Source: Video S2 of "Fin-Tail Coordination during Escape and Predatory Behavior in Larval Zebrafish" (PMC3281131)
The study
The authors use high-speed filming and manually placed landmarks to measure how the tail and pectoral fins of zebrafish (Danio rerio) larvae move during innate behaviors, including escape from a sound and hunting of prey.

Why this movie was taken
It is one of three example movies of predatory strikes, chosen to compare different strikes. Larvae of the Tupfel long fin strain, with no treatment described, were placed 2 or 3 per 55 mm dish with about 100 paramecia as prey. A single transmitted-light view through a dissecting microscope is shown, lit from below, with no fluorescent marker. The larva is probably 7 days post fertilization (average length 4.65 mm), though the caption does not give its age. Original recording was at 506 frames per second; the movie plays at 1/10 real speed. It is not stated whether every recorded frame is kept. No clock or scale bar is visible in the frames supplied.

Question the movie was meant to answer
How do the larva's body, tail and pectoral fins move around a predatory strike, and what happens to the targeted paramecium?

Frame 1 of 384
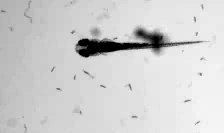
A zebrafish larva, probably about a week old, shares its dish with swimming paramecia. At this age hunting is innate and largely visual: in other work, the retina and optic tectum locate small moving prey, the eyes converge, and hindbrain and spinal circuits drive small turns and forward swims that bring the target in front of the mouth. The strike then combines a tail-driven lunge with jaw opening and, often, suction. Axial muscle bends the trunk and tail for thrust. The role of the paired pectoral fins is less clear: larvae without them swim slowly just as stably, and their beats may mainly stir water along the skin for respiration (PMC4097112). The movie tests how these movements are coordinated and whether the chosen paramecium is caught.

Here the larva shows no propulsive bend: trunk and tail lie almost straight, and the pectoral fins appear as thin translucent folds lying back along the flanks. It is probably between swimming bouts, although one frame cannot exclude gliding. The heavily pigmented eyes lie almost along the body axis, so hunting convergence is not evident, though the resting angle is unknown. Paramecia, the small rods, are plentiful; one lies just ahead and to the side of one eye, others farther off the opposite flank. None sits directly before the mouth, so the target is not yet identifiable.

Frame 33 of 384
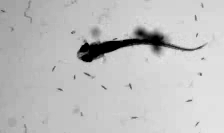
The larva breaks its stillness with an orienting movement and appears to switch its eyes into hunting mode. For roughly the first two-thirds of the interval it holds straight with fins folded, which supports the earlier reading of a pause between bouts. Both pectoral fins then swing out together, within a few milliseconds of the first head yaw and tail curve, and are already starting back at the end. The head yaws about 12 degrees toward the flank with several paramecia, while the trunk and the far tail curve in opposite directions. That S-shape probably reflects spinal circuits driving axial muscle on the two sides in a head-to-tail sequence.

As the turn begins the eyes rotate nasally: the angle between their outer margins widens from about 40 to 55 degrees, turning the rounded head outline into a wedge. In other work zebrafish larvae converge their eyes at hunting onset (PMC12237402), so a prey-directed turn is now the best reading, with head tilt a lesser alternative. The snout swings sideways without advancing, so little forward thrust has been gained, and the shape is not the deep C-bend of a typical escape. The larva turns away from the paramecium near its opposite eye, making that a less likely target; no strike has occurred.

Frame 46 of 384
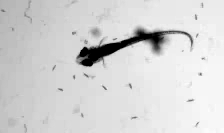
The larva pushes its bend down to the end of the tail and holds it as a hook, turning without lunging. The S-shape resolves as curvature toward the prey-rich flank travels tailward: the far tail sweeps across quickly in the first half, then stays hooked while the front trunk straightens. This probably reflects caudal muscle on that side staying contracted as the rostral segments relax. The interval lasts about 26 ms, since the lamp's mains flicker fits every recorded frame being kept.

The shape resembles the J-turn described in other larval hunting work, where one-sided bends confined to the far tail make heading corrections (PMC3675323), strengthening the case for a prey-directed turn. The eyes rotate further nasally, to about 65 degrees between their outer margins, which supports it too. A single hook could still be one phase of a slow swim. The head yaws slightly further toward that flank with almost no advance.

Both pectoral fins first sweep back. The prey-side fin then swings out a second time, reaching straight out as the tail holds its hook to that side, while the opposite fin stays swept tailward. This suggests that fin and tail muscles on one side are driven together. Nearby paramecia barely shift; none is squarely before the mouth.

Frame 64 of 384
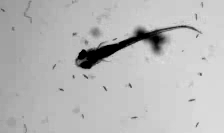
The larva is winding down its turn: the tail hook opens gradually, quickly at first and then more slowly, and the tip never swings past the midline into an opposite beat. That weakens the slow-swim alternative and favours a one-sided J-turn-like correction. The caudal muscle is probably relaxing, with the springy notochord and tissues, slowed by water drag, returning the tail toward straight. Weak contraction on the other side could do the same. The interval lasts about 36 ms.

The head yaws a little further toward the prey-rich flank and creeps forward slightly, while the tail swings the other way, so the whole body has rotated. The prey-side pectoral fin sweeps back from its second outward swing and reaches its flank as the tail hook opens. The opposite fin, already lying well back, only settles a little further. The eyes stay turned nasally, so the hunting state probably persists between movements.

One paramecium now lies roughly along the heading, some distance ahead of the snout, and others remain beside the prey-side eye. The target stays uncertain, and no lunge has begun.

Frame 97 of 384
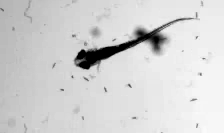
The larva finishes its turn, pauses, then starts a second movement. The tail hook relaxes to nearly straight without a counterbeat, further supporting a one-sided J-turn-like correction, and both pectoral fins settle back toward the flanks. After a brief stillness, both fins swing out almost together while the tail is still nearly straight; the trunk and tail bend only afterwards. This suggests that the motor circuits for fins and axial muscle are recruited in a close sequence, with the fins slightly ahead.

By the end the trunk curves toward the flank away from the crowded prey and the far tail curves the other way, another S-shape that probably marks a bending wave starting tailward. The anterior body swings slightly back, opposite to the first turn, which may be head recoil or a fine correction. The snout has barely advanced, so this could open a slow approach swim or a lunge. The paramecium ahead remains close to the heading, making it a stronger target candidate, still untouched.

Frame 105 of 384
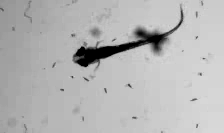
The larva drives its new bend into the far tail, making a small turn opposite to its first one. Curvature toward the flank away from the crowded prey runs tailward: the S-shape unfolds, the far tail passes through nearly straight about midway, then whips quickly into a hook while the trunk straightens. Caudal muscle on that flank is probably contracting as the rostral segments relax, a near mirror image of the earlier J-turn-like bend. This takes about 16 ms.

The body axis rotates back and the snout edges forward only slightly, so the tail is steering more than thrusting. The paramecium ahead now lies closer to the heading, which suggests a fine correction, though the first stroke of a slow swim remains possible.

The pectoral fins, which had swung out together, now fall out of step. The prey-side fin reaches forward and stays there, while the opposite fin sweeps back and begins to swing out again only as the tail hooks to its side. In the first turn it was likewise the fin on the hooked side that made a second swing. The candidate prey barely moves.

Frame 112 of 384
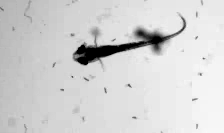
The larva deepens its opposite turn without lunging: the far tail curls into a tighter hook toward the flank away from the crowded prey while the trunk stays nearly straight. Caudal muscle on that flank is probably still shortening. This takes about 14 ms, and no counterstroke has begun.

The head swings toward the hooked side with almost no advance. That carries the heading past the paramecium ahead, which now sits toward the crowded-prey side. The fine-correction reading is therefore weaker: the yaw may be recoil from the tail stroke, to be reversed by a return beat, or the larva may be turning to another target.

The pectoral fins stay out of phase. The prey-side fin sweeps steadily back from its forward reach, while the fin on the hooked side unfolds to stand straight out, its second outward swing of this turn. In other work larval fins commonly swing out together at the start of a slow swim and then alternate in time with the body axis (PMC4097112). An approach swim is thus plausible, but the same pairing of fin and hook appeared in the one-sided first turn, so fin alternation alone cannot tell the two apart.

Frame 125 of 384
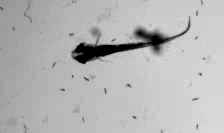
The larva begins to release its second turn: the far-tail hook opens steadily and the tip swings outward and back, but the tail stays bent toward the flank away from the crowded prey and makes no beat to the other side. As after the first turn, caudal muscle is probably relaxing while elastic tissues straighten the tail, though weak contraction of the opposite muscle is possible. This takes about 26 ms.

The head yaws slightly further toward the hooked side and creeps forward. Recoil about to be reversed by a return beat, and a slow approach swim, both now look less likely than a second one-sided turn. The earlier candidate paramecium falls further off the heading, so it may not be the target.

The prey-side pectoral fin folds back steadily, curving along its length, while the fin on the hooked side stays out and only late tilts tailward. This mirrors the first turn, where the fin on the hooked side was also the last to fold, and need not mean sustained rhythmic alternation.

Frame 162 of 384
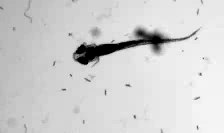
The larva ends its second turn and starts a third movement, this time back toward the crowded prey. For most of the interval the far-tail hook opens without a counterbeat, supporting a second one-sided turn driven by relaxing caudal muscle. If every frame was kept, the interval lasts about 73 ms.

Both pectoral fins first fold back, then swing out again while the tail is still uncurling. The prey-side fin reaches forward, eases back, then angles forward again. Only at the end does the anterior body bend toward the prey side, with the far tail still curved the other way. Fins again precede axial bending, as in the second movement.

The head yaws toward the candidate paramecium, reviving it as a target, though it is still off the heading. The snout slips slightly backward, probably from the bend or the fins pushing water forward. The head outline looks rounder, which could be jaw or hyoid movement or just a tilt; no prey is taken.

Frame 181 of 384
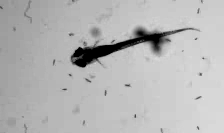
The larva completes its third turn, again toward the crowded prey, and brings the candidate paramecium close to its heading. A bend toward that flank runs tailward from the trunk, replacing the last of the opposite hook. The far tail whips across and hooks in the first half, then uncurls almost straight without a counterbeat. This supports another J-turn-like correction, probably caudal muscle contracting on the prey side. The interval lasts about 38 ms. This hook opens faster than the last, perhaps because opposing muscle helps, or simply because contraction ends sooner.

The prey-side pectoral fin sweeps back, then swings partway out again while the tail is hooked to its side. The opposite fin reaches forward early and then sweeps back to lie tailward. This reverses the order of the second turn and matches the first: in all three turns the fin on the hooked side makes an extra outward swing. Shared drive to fin and axial motor neurons of one side would explain it, though body motion could help move the thin fins.

The snout advances slightly, and the paramecium stays almost still, so rotation of the larva does most of the aligning. This strengthens it as the target, but it remains clear of the snout, with no lunge or clear mouth opening.

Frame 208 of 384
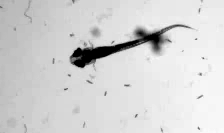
The larva pauses after its third turn, then begins a fourth movement with the candidate paramecium almost straight ahead. The last of the tail hook relaxes early, with no counterbeat, and the tail then stays straight for most of the interval, which supports another discrete one-sided correction rather than continuous swimming. If every frame was kept, the interval lasts about 53 ms.

The pectoral fins fold only partly during the pause, the prey-side one curling in toward the flank, and both then reach outward and forward. Only in the last 10 ms or so does the body bend: the mid-trunk curves away from the crowded prey and the far tail lags the other way. This S-shape resembles the start of the second movement and probably reflects axial muscle firing in a head-to-tail sequence.

The snout creeps forward slightly, and the paramecium drifts a little toward the side of the new bend. A fine correction fits, but an approach swim or strike could also begin this way; no capture is visible.

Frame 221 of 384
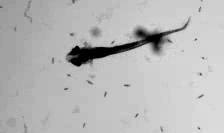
The larva completes the half-beat begun at the last frame and, for the first time, couples a small correction to a noticeable approach. The far tail first bends a little further toward the crowded prey, then whips across midway. By the end the bend has run to the tip as a short hook, probably caudal muscle on the flank away from the crowded prey contracting as more rostral segments relax. This takes about 26 ms.

The head yaws slightly toward the hooked side, putting the candidate paramecium almost exactly on the heading, while the snout steadily closes roughly a fifth of the gap. The prey barely moves, so the larva does the closing. No return beat follows yet, leaving a J-turn-like adjustment and an approach swim both possible.

The pectoral fins beat out of phase with each other and in step with the tail. The prey-side fin reaches forward as the tail bends to its side, then sweeps back as the tail crosses and is starting out again at the end. The opposite fin sweeps back early and comes out as the tail hooks to its side. Alternation tied to the axis is typical of slow swims in other work (PMC4097112), which tilts the balance toward an approach swim. The eyes remain strongly turned nasally, giving the wedge-shaped head. No lunge or capture is visible.

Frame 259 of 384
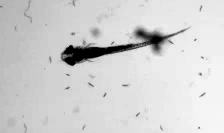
The larva turns its last half-beat into a short approach swim, then coasts with the candidate paramecium just ahead of its mouth. The far tail partly unhooks, its tip bending back toward the crowded-prey side, then hooks again toward the opposite flank. This repeated bending favours rhythmic axial drive over a single J-turn-like correction, with the two flanks probably contracting in turn, although no clear swing past the midline is visible. The second hook then opens, quickly at first and then slowly. The interval lasts about 75 ms.

The snout advances fairly steadily through the second hook and more slowly as the larva coasts. The paramecium also shifts ahead and tilts, slowing the closing of the gap; it may be swimming, or water pushed by the head may carry it. A slight yaw keeps it close to the heading.

The pectoral fins continue to alternate, each swinging out as the tail tip bends to its own side: the prey-side fin first, then the opposite one as the prey-side fin folds. The rhythm, about 28 ms per beat, matches the tail's, so one spinal and hindbrain pattern probably drives both. The fins then fold close to the flanks for the coast. No lunge or capture is visible.

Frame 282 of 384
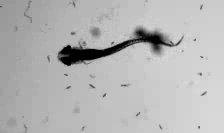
The larva launches a vigorous bout after a short coast, now driving bends in alternating directions along its body instead of a single steering hook. It first lies nearly still, then both pectoral fins swing outward about 10 ms before any clear tail bend, again placing fin recruitment ahead of axial undulation. The interval lasts about 45 ms, and most of the bending falls in the last 20 ms or so.

The far tail first curves toward the crowded prey, then whips across into a hook toward the opposite flank. By the end a new curve concave toward the prey has formed ahead of that hook, and the trunk in front of it is bending the other way. Several opposite curves along the body at once probably reflect fast left-right alternating muscle activity travelling tailward, though some tip curvature is water drag.

The fins complete a full alternating beat with the tail. The opposite fin peaks and folds first, the prey-side fin reaches forward as the tail bends to its side and then folds, and the opposite fin is out again as the tail hooks to its flank. The snout slips back a little at first and advances mainly in the last 10 ms. The paramecium also drifts ahead, so the gap narrows only slightly. This may be the opening of the strike or a stronger approach swim; no clear gape or capture is visible.

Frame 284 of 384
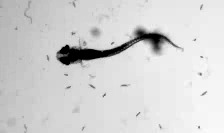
The larva is now driving a travelling bend out through its tail tip, turning the new bout into real thrust. The curve that is concave toward the crowded prey deepens and runs tailward. The tip, which pointed to the opposite flank, sweeps across about a tenth of a body length, while the mid-trunk keeps its opposite curve. This takes about 4 ms, so caudal muscle on the prey side is probably pulling hard, with water drag making the thin tip lag.

The snout gains slightly in both steps and the candidate paramecium also shifts a little ahead, so the gap shrinks only marginally. Pushed water could explain that shift.

The pectoral fins are in the second beat of this bout. The opposite fin stands straight out at its peak, and the prey-side fin unfolds from the flank as the tail swings toward its side. Fins kept beating during a strong tail stroke are unlike the folded fins of fast axial swimming in other larval work (PMC4097112), so the bout still shares the slow-swim pattern. A strike is becoming more plausible, but no gape or capture is clear.

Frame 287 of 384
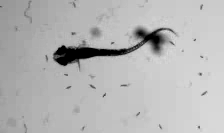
The larva passes its alternating bends tailward and begins to close on the candidate paramecium. The mid-trunk curve, concave toward the flank away from the crowded prey, moves into the tail while the trunk ahead of it straightens. The prey-side curve moves out near the tip, and the tip swings about a tenth of a body length toward the opposite flank. This takes about 6 ms. Axial muscle is probably activating in successive segments on alternating flanks, and the moving bends push water backward.

The snout advances steadily and outpaces the paramecium, which shifts ahead more slowly, so the gap shrinks by more than a quarter. A slight yaw toward the prey side, probably recoil, leaves the target near the heading.

The pectoral fins keep alternating with the tail: the far-side fin draws back to its flank as the prey-side fin straightens out, peaking while the far tail is bent to its side. The second beat of this bout comes about 22 ms after the first, faster than in the approach swim. No gape or capture is clear.

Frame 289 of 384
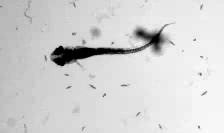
The larva is driving itself at the candidate paramecium as its tail stroke runs out toward the tip. The curve concave toward the flank away from the crowded prey slides further tailward, leaving the trunk and tail base almost straight. The tip sweeps about a tenth of a body length toward that same flank, and its opposite curve shrinks. If every frame was kept, this takes about 4 ms. Caudal muscle on the far flank is probably shortening, while water drag makes the thin tip lag.

The snout advances in both steps, faster than the paramecium shifts ahead, so the gap shrinks by roughly another fifth with the target still near the heading. Water pushed by the head may carry the prey.

The prey-side pectoral fin now sweeps steadily tailward, following the far-side fin, which already lies back. This fits either alternating beats or staggered folding that would reduce drag in a lunge; whether the far-side fin reaches out again would distinguish them. The snout looks paler, but the whole scene brightens, so I cannot call this a gape.

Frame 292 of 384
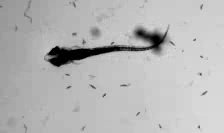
The larva strikes, and the candidate paramecium has probably been captured. As the snout drives forward, the prey meets the mouth about two-thirds of the way through and is no longer visible by the end. It stops drifting ahead and shifts slightly back toward the mouth, which fits suction from rapid jaw and hyoid expansion, although forward motion does most of the closing. The front of the snout now projects beyond the eyes as a pale rim even though the scene darkens, so the mouth is very probably open. Prey hidden beneath the head remains possible. This takes about 6 ms.

The tip's opposite curve disappears, leaving a hook toward the far flank, while a new bend concave toward the crowded prey starts in the trunk. Alternating axial muscle activity is therefore probably still powering the lunge.

The prey-side pectoral fin folds to its flank. The far-side fin, which in earlier beats swung out as the tail hooked to its side, this time stays folded, so the alternating rhythm breaks and both fins lie back together at capture. Other work describes active holding of the fins against the body during fast swimming (PMC4097112); reduced drag could be one benefit here.

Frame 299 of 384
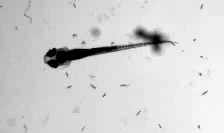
The larva completes its gape, shuts its mouth and brakes, and capture now looks more likely. The open mouth shows as a pale ring that juts furthest ahead of the eyes about 4 ms into the interval, after the prey has vanished. It then shortens to a blunt snout over the next 8 ms, as expected when the jaws close. The trunk decelerates and stops just after midway, so the slight backward slip of the snout is the jaw retracting rather than the body reversing. All this takes about 14 ms.

The folded pectoral fins swing outward, the far-side one leading by a few milliseconds, and then sweep forward until both lie beside the head. Unlike the alternating beats before, this is nearly synchronous. It coincides with the loss of speed and probably pushes water forward to brake. A paramecium near the prey-side fin rotates as that fin passes, evidence of local flow or contact.

The far-tail hook swings back through straight; a slight tip curve toward the crowded prey overlaps a paramecium, and no new trunk bend forms, so propulsive axial drive is probably ending. Paler tissue bulges behind the eyes, perhaps the opercula flaring to expel water, but the forward fins overlap it. The target does not reappear ahead of the mouth; swallowing itself is not visible.

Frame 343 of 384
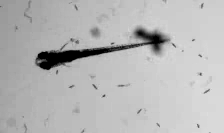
The larva shifts from tail-driven lunge to fin rowing, creeping forward past the strike point with its trunk and tail almost straight. Both pectoral fins sweep back to stand out from the flanks, reach forward again, then sweep back together, and the snout gains about 6% of a body length. It moves fastest during the second sweep and slows as the fins tilt tailward, so paired fin muscles pushing water backward probably provide much of this thrust, with leftover glide possible. This takes about 87 ms. The forward fin sweep that accompanied the stop may also have served as the recovery stroke for this rowing.

The prey-side fin finally folds toward the flank while the opposite one stays out, another staggered return. The slight tip curve of the tail relaxes and the tail lies clear of the paramecium beside it.

The eyes rotate back outward in the first 40 ms or so: the angle between their outer margins falls from about 60 degrees to about 45, close to its value before the hunt. This suggests that the larva has ended its hunting state, as convergence is kept through prey capture in other work (PMC12237402). The pale bulge behind the eyes shrinks as the fins clear the head, so it may have been fin overlap rather than opercular flaring. The target does not reappear, consistent with capture.

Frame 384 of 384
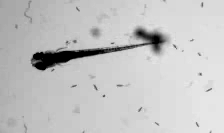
The larva ends the sequence by coasting: the fin stroke is over, and the body slides forward about 3% of its length with trunk and tail straight. If every frame was kept, this takes about 81 ms. The snout moves fastest early and keeps slowing, as expected when water drag uses up leftover momentum at this small size. The opposite pectoral fin closes toward its flank, mostly in the first half, while the prey-side fin already lies back. Fin muscle may be drawing the opposite fin in, or the fin may be swept back passively by the flow; its late backward motion could add a little thrust.

No new bend or fin stroke begins, so the motor circuits are probably between bouts again. A paramecium beside the prey-side eye rotates and stays untouched, so the larva shows no renewed pursuit.

The target never reappears around the mouth, even though the head has moved past the strike point. That makes prey merely hidden beneath the head less likely and strengthens the case for capture, but swallowing is not visible.

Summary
The larva hunts in discrete bouts, probably as vision updates spinal circuits for axial and fin muscle. Times count from the first frame; the lamp's mains flicker fits every recorded frame being kept, 2 ms apart.

It starts straight with folded fins and eyes nearly along the body axis. The eyes converge as it begins three mostly one-sided turns (about frames 26–86, 50–170 ms; 93–156, 180–305 ms; 158–195, 310–385 ms). Each sends a bend into a far-tail hook that relaxes without a clear counterbeat, rotating the head with little advance. The first two turns each carry the heading past the eventual target, in opposite directions; the third brings it back to within a few degrees.

A short approach swim closes part of the gap (frames 205–259, about 400–510 ms). From about frame 270 (530 ms), alternating bends travel tailward and drive the lunge. The paramecium disappears at the mouth by frame 292 (575 ms), when the fins lie back.

The gape peaks just afterwards (frames 293–294) and closes by 298 while the fins sweep forward and the body stops (frame 299, 589 ms). The eyes then diverge, fin strokes carry the larva onward with a nearly straight tail (to frame 343, 676 ms), and it finally coasts.

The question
This movie answers the movement part clearly for one strike. One-sided tail hooks aim the larva, and alternating tail bends power the approach and lunge. The fins usually swing out together first, then beat in step with the tail, each fin reaching out as the far tail bends to its own side. This pattern breaks at capture, when both fins stay folded. Afterwards both sweep forward nearly together, probably braking, then row.

The paramecium's fate is answered partly. It drifts ahead of the snout, shifts slightly toward the opening mouth, vanishes by frame 292 and does not reappear by frame 384, even after the head has moved on. Capture is likely, mainly by forward swimming with some suction, but swallowing is not visible. The study's companion examples are described as suction without forward movement and as an explosive S-start, so this strike lies between them; one example of each cannot show how often each occurs.

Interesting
First, the angle between the outer margins of the eyes rises from about 40 degrees to 55–65 during the first turn (frames 24–40), stays near 70–75 through the hunt, and falls to about 45 within 45 ms of capture. This fits hunting convergence, known to begin at hunting onset and last through capture (PMC12237402). I am fairly confident, since the change tracks the hunt rather than single tail beats. Tracking each eye at higher magnification would settle it.

Second, fin and tail rhythms match, with beats about 28 ms apart in the approach and 22 ms in the strike. In other larvae the fins likewise swing out together and then alternate with the axis, yet finless larvae swim slowly just as well (PMC4097112), so what the beats do here is open. The fins also lead clear tail bending by about 10 ms in several bouts. Fin motor neurons may be recruited earlier, or the heavier trunk may respond later. Paired recordings from fin and axial motor nerves would separate these, and filming finless larvae would test whether the fins help the strike.

Third, the target drifts ahead during the approach, then reverses as the mouth opens. Prey can be pushed by an advancing fish's bow wave, and suction can counter it (PMC9626256). Confidence is low, because the reversal lasts about one frame and the prey may swim. Tracer particles with side-view jaw imaging, and immobilised prey, would test this.

